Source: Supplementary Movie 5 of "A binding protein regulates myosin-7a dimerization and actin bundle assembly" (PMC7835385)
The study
The authors study Drosophila myosin-7a, an actin-based motor protein, and M7BP, a protein found in a yeast two-hybrid screen using the myosin-7a tail as bait. They examine the two with purified proteins and in living cultured cells.

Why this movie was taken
It is part of the live-cell work, made to view the motor and the actin cytoskeleton together at high resolution. Drosophila S2 cells were transfected to express both myosin-7a and M7BP, about 48 h before being moved to concanavalin A-coated glass, and imaged 1-3 h after adhering. Green is the GFP tag on myosin-7a; red is F-tractin-mCherry, a reporter of filamentous actin. M7BP is not shown in a colour of its own. Imaging is TIRF structured-illumination microscopy, which shows the region close to the glass. Three panels show the same field: left, merge; middle, green; right, red. One frame every 10 s for 30 min. Scale bar 5 µm. No clock is printed.

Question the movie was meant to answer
Where are myosin-7a and filamentous actin relative to each other in cells expressing both proteins, and how does each change or move over time?

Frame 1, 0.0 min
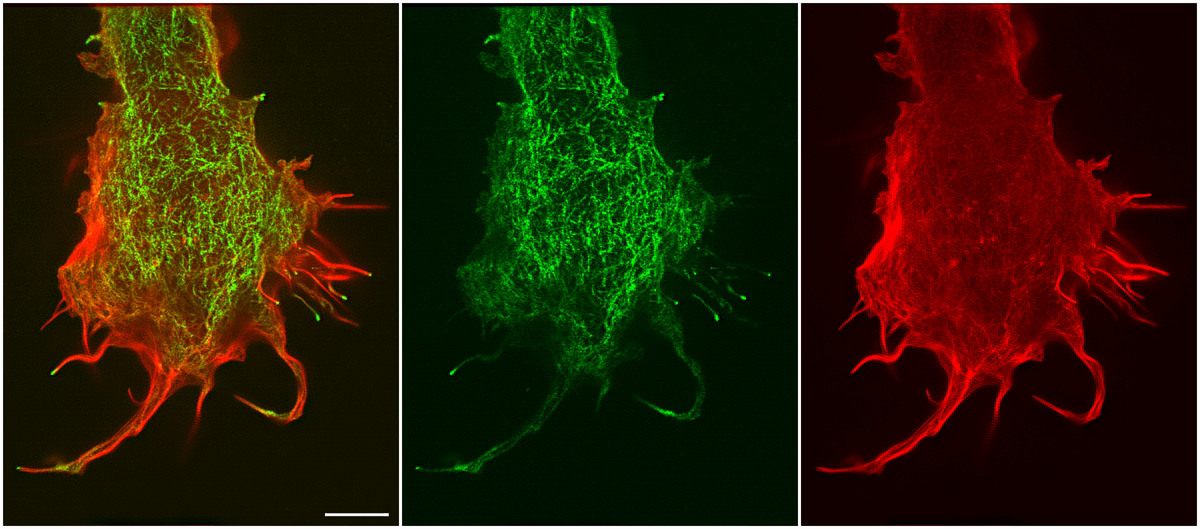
Myosin-7a is a barbed-end-directed actin motor. Earlier work on the fly protein showed that its tail can fold back onto the head and hold it inactive, and head-tail autoinhibition is shared by related MyTH4-FERM myosins (PMC8352590), so a tail-binding partner such as M7BP could plausibly unfold it, pair it or tether it. In filopodia, actin bundles generally point their barbed ends at the tip, so an active motor should collect there. The movie asks where the motor sits on actin when M7BP is co-expressed, and whether motor and filaments move together.

This S2 cell is already spread on concanavalin A, with a broad adherent body and many protrusions. Its ventral cortex is a fine F-actin meshwork with a few compact puncta, and it thickens into bundles along the margins and in the protrusions. Myosin-7a forms short, bright, branching threads across the cell body. These threads are more contrasted than the actin but tend to lie on its fine strands: the two fine patterns correlate at about 0.46, and the match vanishes if one image is displaced by under 1 µm. The motor is therefore probably bound to cortical filaments, loading some far more than others. At the scale of the whole cell it does not follow actin density, because the actin-rich margins carry comparatively little motor. Bright myosin-7a spots cap several filopodia, as expected if active motors walk outward, but one frame cannot show transport.

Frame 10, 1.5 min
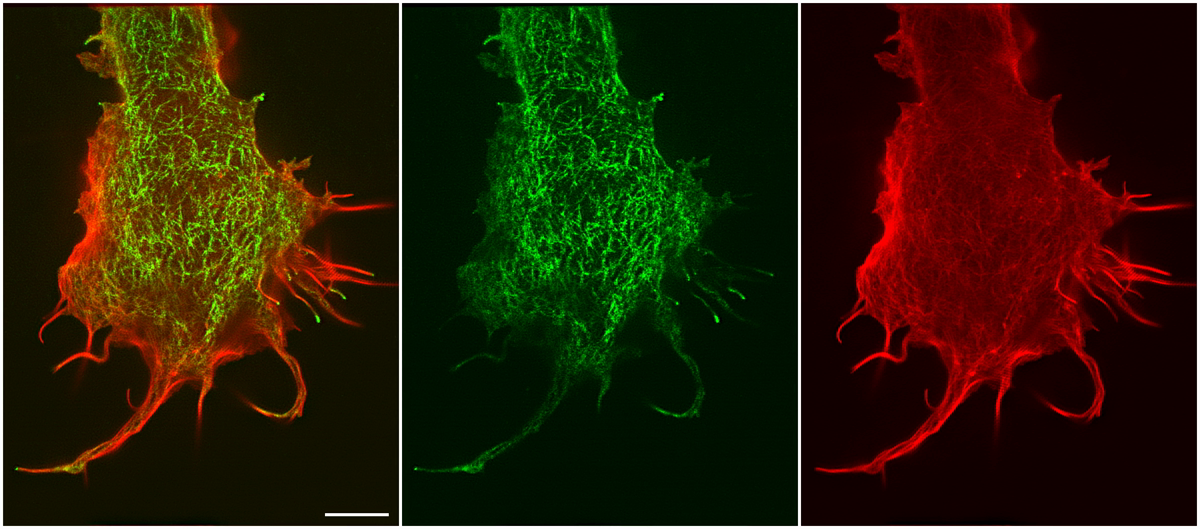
The myosin-7a network is being rebuilt together with the actin beneath it, while the cell's shape holds. After 90 s the fine motor pattern of the body has lost almost half of its resemblance to the start (correlation 0.55), the F-actin meshwork has changed to a similar degree (0.48), and motor threads still tend to lie on the actin strands. This suggests steady turnover, with motors probably binding, releasing or being carried as cortical filaments grow and disassemble; threads cannot be followed well enough to tell these apart or to show directed walking.

Filopodia behave differently from one another. On the right, several keep their myosin-7a caps, as expected if motors are retained or continually resupplied at the tips. At the lower left, a cap falls to less than half its brightness within about 20 s, near 0.5 min, and the bundle then draws back by roughly 1 µm. F-actin at the receding end stays bright, so motor release is likelier than lifting out of the TIRF field. Lifting is likelier for the looped protrusion, whose end blurs in F-actin as its myosin-7a signal dims. At the bend of the long trunk, a new side branch sprouts from about 0.8 min and reaches roughly 1.5 µm without a motor cap.

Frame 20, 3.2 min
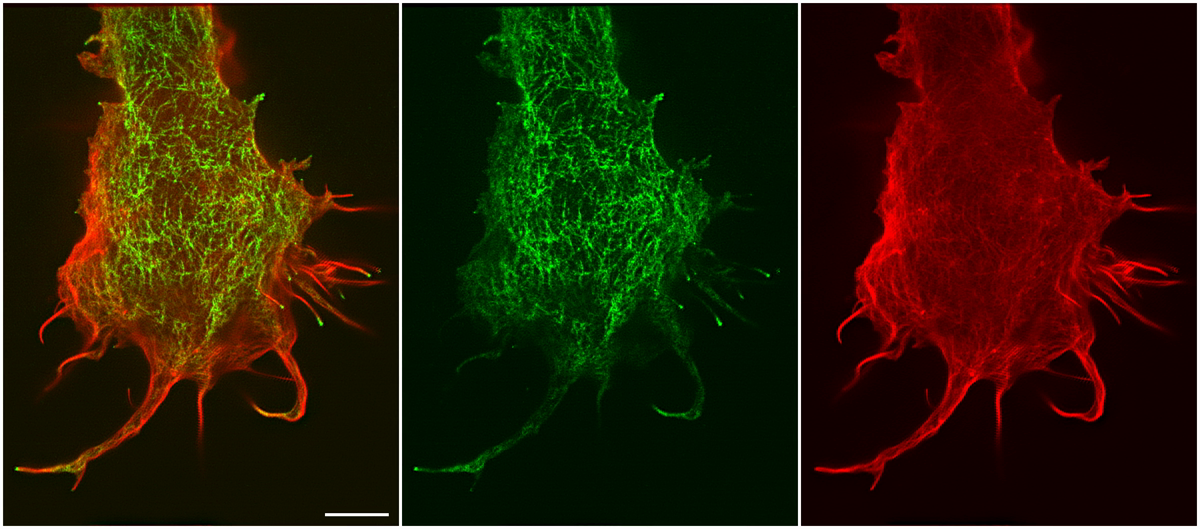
The lower margin is sending out new protrusions, and their growth does not depend on a visible build-up of myosin-7a. Between the long trunk and the looped protrusion, a thin F-actin sheet first spreads outward. From about 2.3 min a fine filopodium emerges from its edge and lengthens toward the loop, gaining roughly 2.5–3 µm in under a minute. That rate fits actin assembly at barbed ends at the tip, perhaps by formins or Ena, which are not labelled here. No clear myosin-7a cap marks the growing tip, though a small motor cluster could be too faint, or the tip too high, to see. The side branch at the trunk's bend likewise keeps lengthening without a cap. On the loop's outer side, a small actin-rich spur bends down and joins the loop's base.

On the right, two capped filopodia still hold bright myosin-7a at their ends, but the cap of the short one between them dims to about half while its actin core remains, so capping varies between filopodia and with time. In the body, motor threads keep rearranging, while the new actin-rich web stays comparatively motor-poor.

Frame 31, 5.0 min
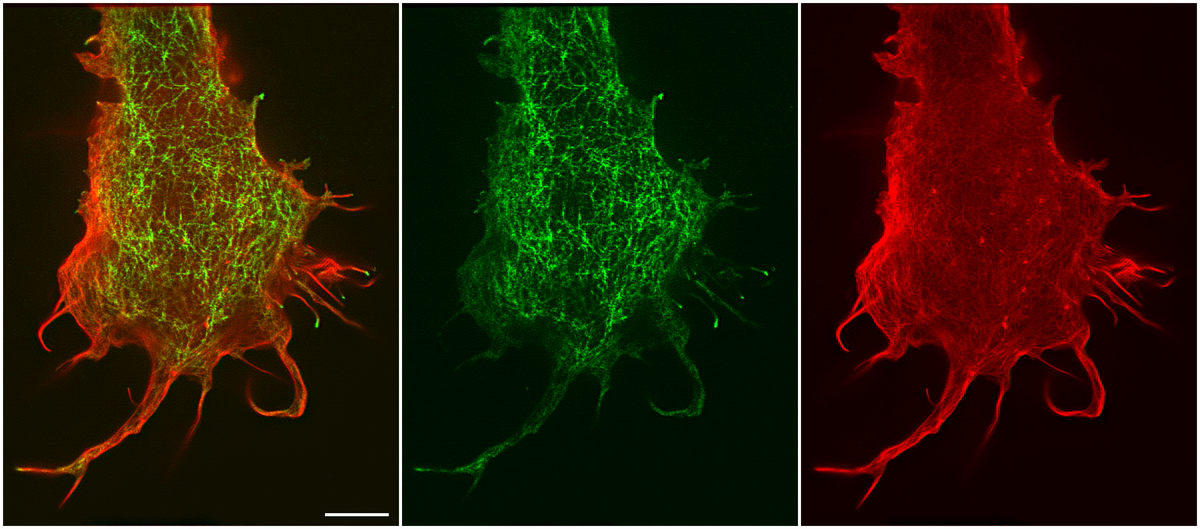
The ventral cortex is again assembling bright, compact F-actin puncta. A few were present at the start and thinned out over the first minutes; from about 4.3 min new ones brighten at scattered sites, including one near the centre of the body that appears within about 30 s. Such quick, local assembly probably reflects Arp2/3-driven branching, as at endocytic or vesicle-associated patches in other cells, or early adhesive foci; no marker here distinguishes these. On average myosin-7a is little higher at the brightest puncta than around them, although the central one sits on a motor thread, so puncta are not general collecting sites for the motor.

On the right, a long filopodium without a bright cap curls up into a hook by 4.7 min, bringing its end beside the capped tip of its straighter neighbour, which keeps its motor. The bundle is therefore flexible, though what pushes or pulls it is unclear. Below them, the short filopodium's cap almost disappears by 4.0 min and partly returns by 5.0 min, so a cap can refill. The looped protrusion gains a thin, curled F-actin end as its distal myosin-7a signal fades. The trunk's own cap brightens to about 4.2 min and then weakens, while the side branch at its bend has reached about 4 µm with only faint motor.

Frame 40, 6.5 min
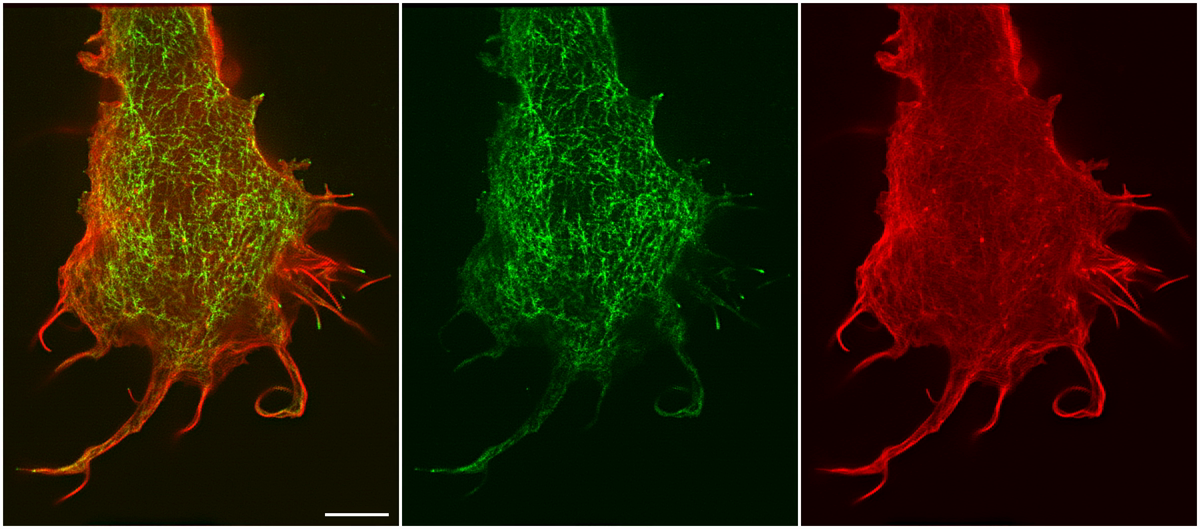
The cell is remodelling its lower protrusions by bending and losing them as well as by growing. The looped protrusion keeps curling inward, from an open hook at 5.0 min to a nearly closed ring by 6.5 min, probably as elongation, twist or tension acts on a flexible actin bundle. Weak myosin-7a now follows the curl, so its earlier distal fading was more likely lifting out of the TIRF field than permanent motor loss.

The thin filopodium between trunk and loop fades around 5.5 min and is gone by 5.7 min, through retraction, disassembly or lifting. A short, ruffled F-actin edge then spreads beside its former base. The thicker filopodium nearer the trunk loses about 3 µm of visible length as its outer end blurs and swings, which points to lifting as much as shortening. At the trunk's tip the motor cap and the F-actin fade together, again as expected if the end leaves the TIRF field. On the right, the hooked filopodium straightens outward, so its bend was reversible.

Several F-actin puncta, notably the central one, stay put through the interval while others fade and new ones appear nearer the right margin. Such persistence is long for a typical endocytic patch. Myosin-7a threads keep rearranging, and most puncta gather no extra motor.

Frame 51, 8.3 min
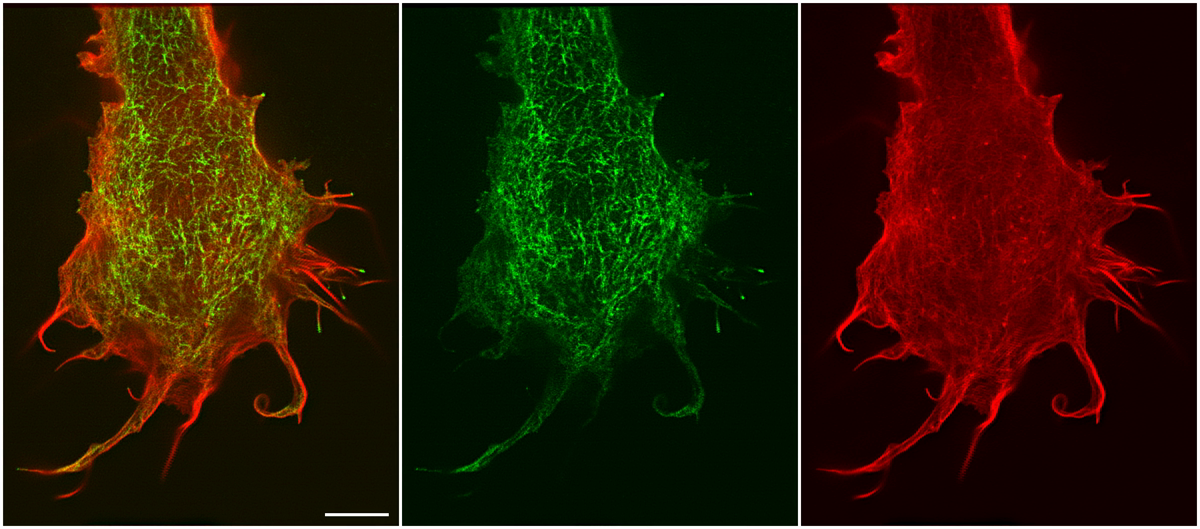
The cell is bringing the filopodium between trunk and loop back to its earlier length, again without a visible myosin-7a cap. Its blurred F-actin end reaches farther out by 7.7 min, then appears straight and sharp by 8.3 min, about 3 µm beyond its last visible end. This is close to where the tip lay at about 5 min, so much of the apparent gain may be the shaft settling back into the TIRF field, with some assembly possible. On its loop-facing side, the ruffled edge recedes, while on the trunk side an F-actin web fills the gap by 8.3 min. This local switch in edge advance is probably Arp2/3-dependent, and the web remains motor-poor.

The looped protrusion contracts from a near-closed ring to a smaller, open curl by 7.2 min, then largely holds that form, consistent with partial shortening or relaxation of its bundle. A small spur emerges at its elbow.

The central F-actin punctum draws out into a short streak and then fades, so even long-lived puncta turn over. On the right, two filopodia keep their myosin-7a caps while the lowest cap sinks to about half and then starts to recover, its actin core unchanged in length. Motor caps and bundle length therefore vary separately here.

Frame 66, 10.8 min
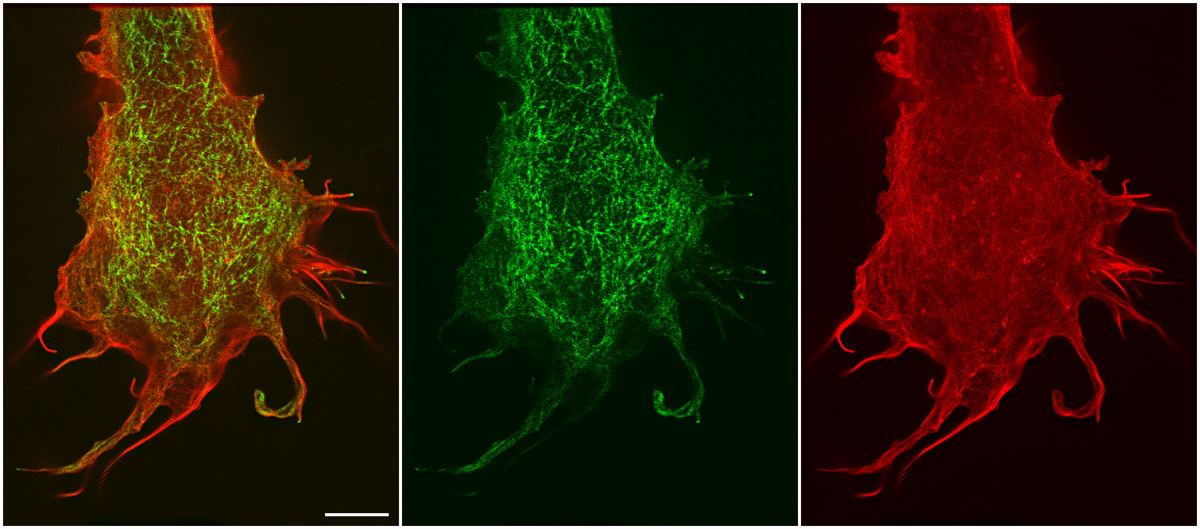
The cell is converting the protrusion beside the trunk into a long, bundled filopodium. Its F-actin core lengthens by roughly 3–4 µm and swings toward the trunk until the two run nearly parallel. Barbed-end assembly probably drives the growth, while the web joining their bases could help draw the bundles together. The web's rim settles into a taut arch spanned by crossing filaments, so it is probably under tension. Faint myosin-7a now reaches this web and the protrusion's shaft, but no clear cap marks its tip: the motor seems to populate new actin only after it forms.

Elsewhere, myosin-7a brightens at the end of the curled protrusion from about 10.0 min, with little change in the curl's shape, consistent with outward delivery or the end settling toward the glass. Conversely, the lowest capped filopodium on the right loses its cap signal from about 10.0 min while F-actin remains visible, so caps are not permanent. Body threads and F-actin puncta keep turning over independently.

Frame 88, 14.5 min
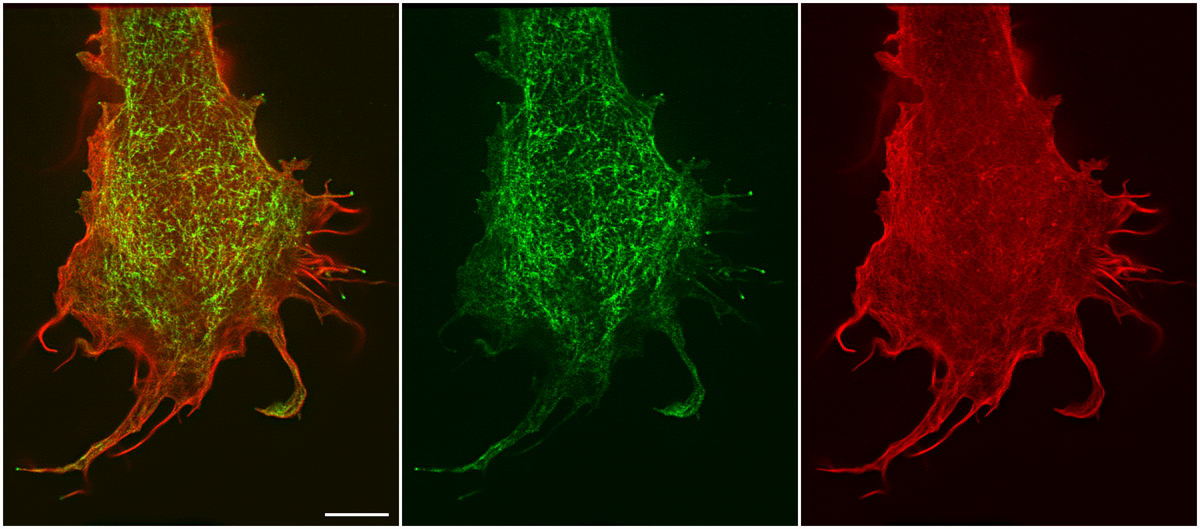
The cell is folding several of its filopodia back on themselves. At the upper right, a long filopodium bends through a right angle by 12.2 min and then doubles back, until its end reaches the cell margin at about 14.5 min. A bright myosin-7a cap appears at that end as it arrives, probably because a motor-bearing tip has dropped into the TIRF field. Beside the trunk, the filopodium that had just lengthened loses its outer stretch from view at 11.2–11.5 min, and its end then turns back as a narrow hairpin against the trunk, still without a cap. These are flexible bundles, but the force that bends them is not visible.

The web at the base of these protrusions thickens, probably through branched assembly and bundling. Left of the trunk, a small hooked spur straightens by 12.0 min and bridges to the body margin as a taut strand. The filopodium farther left buckles and draws inward from about 13.3 min. At the trunk's tip, motor and F-actin return together by 13.3 min, as if the end had settled again.

The curled protrusion progressively closes its hook into a flattened, tapered foot by 14.5 min, where myosin-7a stays concentrated. At the lower right, the filopodium that lost its cap folds into its neighbour by 11.5 min and shows no cap afterwards, while the short capped filopodium above it keeps its own throughout. Body threads still rearrange.

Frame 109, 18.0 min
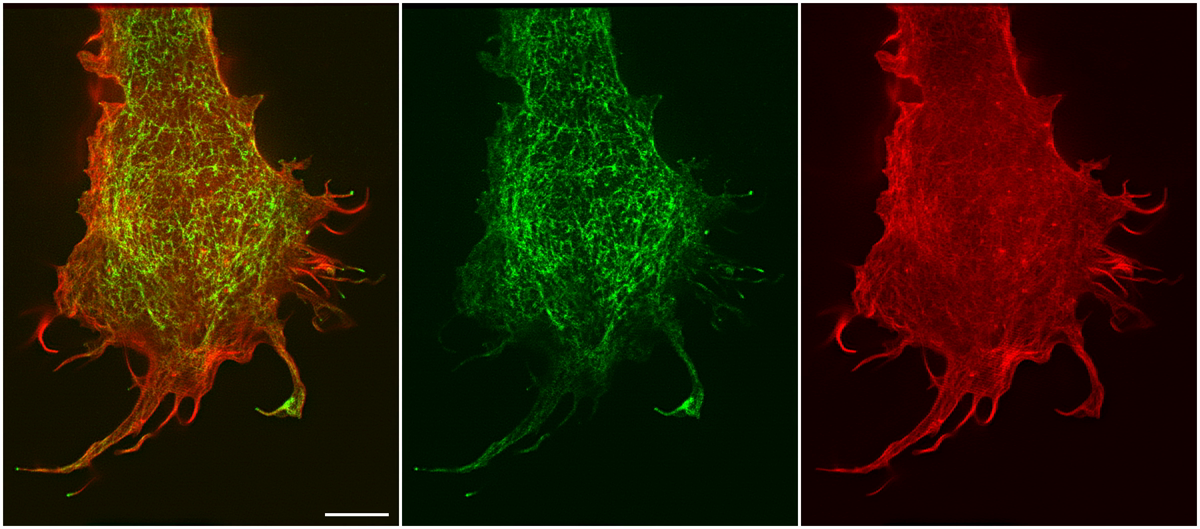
The curled protrusion is now gathering myosin-7a within its foot as the foot itself compacts. From about 15 min the motor signal condenses from a spread-out patch into a small, bright cluster, most intense near 16–17 min. Total motor signal there rises only about a tenth and has fallen back by 18.0 min, while F-actin drops by about a fifth. This favours crowding of motors already present as the scaffold shrinks, with at most modest delivery from the shaft, rather than new actin drawing them in.

At the lower web, a new filopodium grows to about 4 µm by 16.0 min without a cap; its outer part then blurs, and it bends over to join a neighbouring spur as a narrow loop by 18.0 min. The filopodium beside the trunk collapses its hairpin into a blunt, kinked end, with weak motor along it but no cap. By contrast, the side branch at the trunk's bend, which has kept a sharp F-actin end with little motor, gains a clear myosin-7a cap at 15–16 min. Here capping follows growth by many minutes.

At the lower right, a filopodium curls into a near-closed ring by about 16.3 min and stays curled, while the buckled left one is replaced by straighter bundles. The cap on the folded filopodium stays bright against the cell margin. F-actin puncta keep turning over and motor threads keep rearranging.

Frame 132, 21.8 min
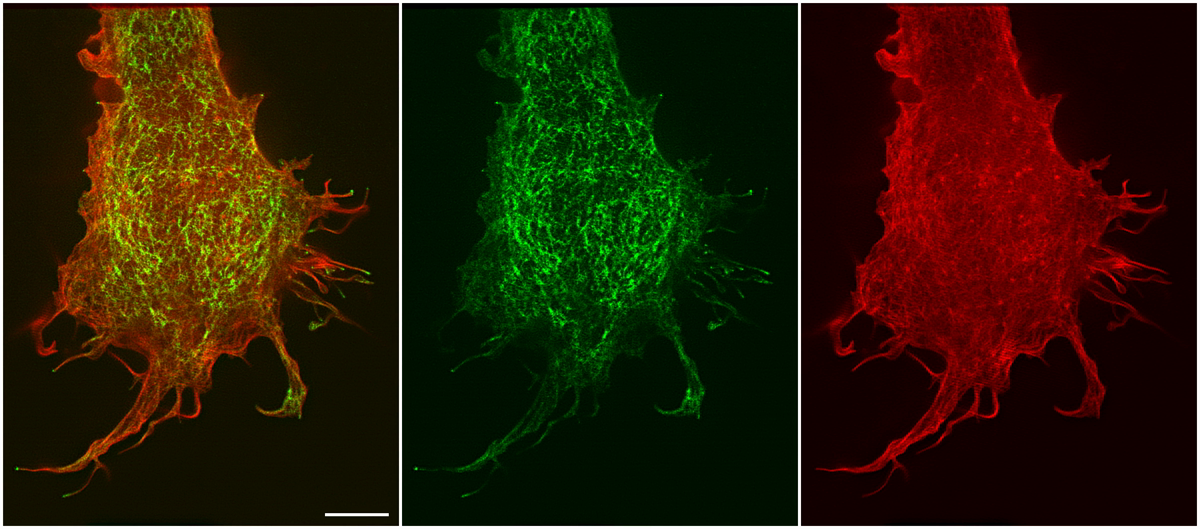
The cell is dispersing the myosin-7a cluster in the curled protrusion's foot. The cluster shrinks and dims by about 19.3 min, and by 21.8 min only small motor spots remain along the foot and the shaft just above it. Foot F-actin falls with the motor at first, opening into strands around a gap, but is steady from about 20 min while the motor keeps dropping. The concentration was therefore reversible. Motors may have detached, spread along the bundles or left with a part that lifted from the TIRF field.

The trunk's side branch becomes visible in F-actin along its whole length, from the trunk's bend to its capped tip, by 20.7–21.8 min. The stretch that had looked missing had thus more likely lifted than disassembled. At the left margin, the hooked filopodium draws into a smaller, kinked curl, probably through retraction or buckling.

At the lower right, the ring of F-actin opens, and its free end carries a bright stretch of myosin-7a around 20–21 min before shrinking to a motor-rich knob. Elsewhere on the right, myosin-7a dots several filopodial shafts as well as their tips, and a tiny cap marks an upturned end, consistent with motors loading along bundles and collecting at ends, though no directed run can be followed. Body threads and F-actin puncta still turn over.

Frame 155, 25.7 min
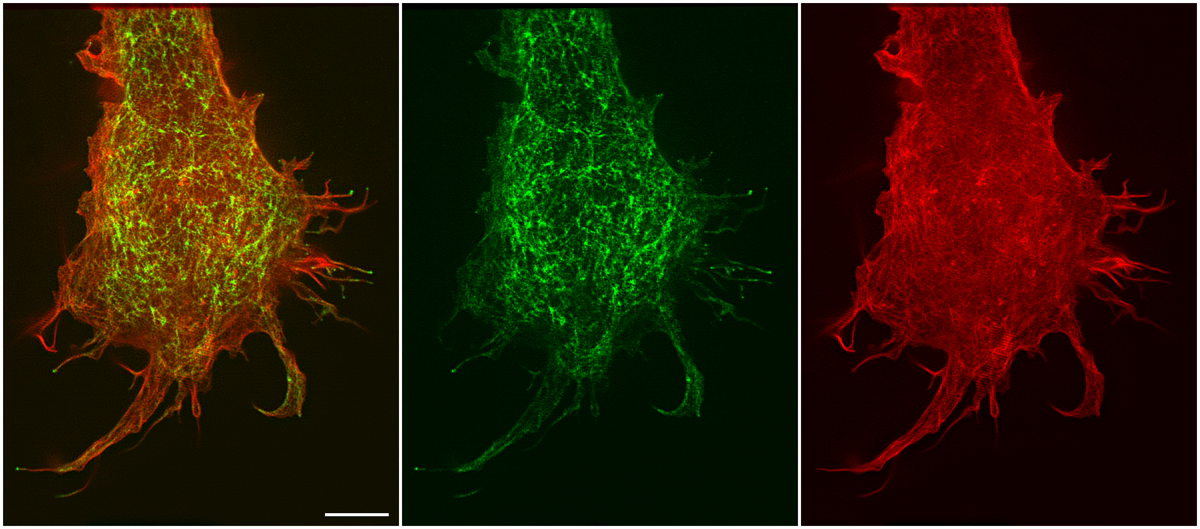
The cell is gathering some of its F-actin into larger, irregular patches. By 23.7 min a cluster stands out near the upper centre of the body and persists to 25.7 min, and a broader area toward the right side becomes enriched by about 24.5 min and stays so. Local Arp2/3 assembly or contraction of the cortex could do this. Myosin-7a is also somewhat denser than average in both areas but gains little as the actin brightens, so the new actin is not matched by a comparable burst of motor. Its threads still rearrange, and several meet at bright, star-like nodes, perhaps where filaments cross or motors cluster.

In the curled protrusion, the foot smooths into one broad hook, and the remaining motor spots give way to weaker signal along shaft and foot, which suggests spreading along the bundle, though some release is possible. A thin arm from the foot lengthens to about 24.7 min and draws back again by 25.7 min. The trunk's tip keeps its motor cap throughout. Its side branch, by contrast, loses its cap by about 24.7 min while faint motor and F-actin remain along its outer part and the stretch near the trunk blurs, so motors may have spread or left, or the tip may have risen. The narrow loop at the lower web stretches into a hairpin. The kinked left filopodium opens into a straighter, forked shape.

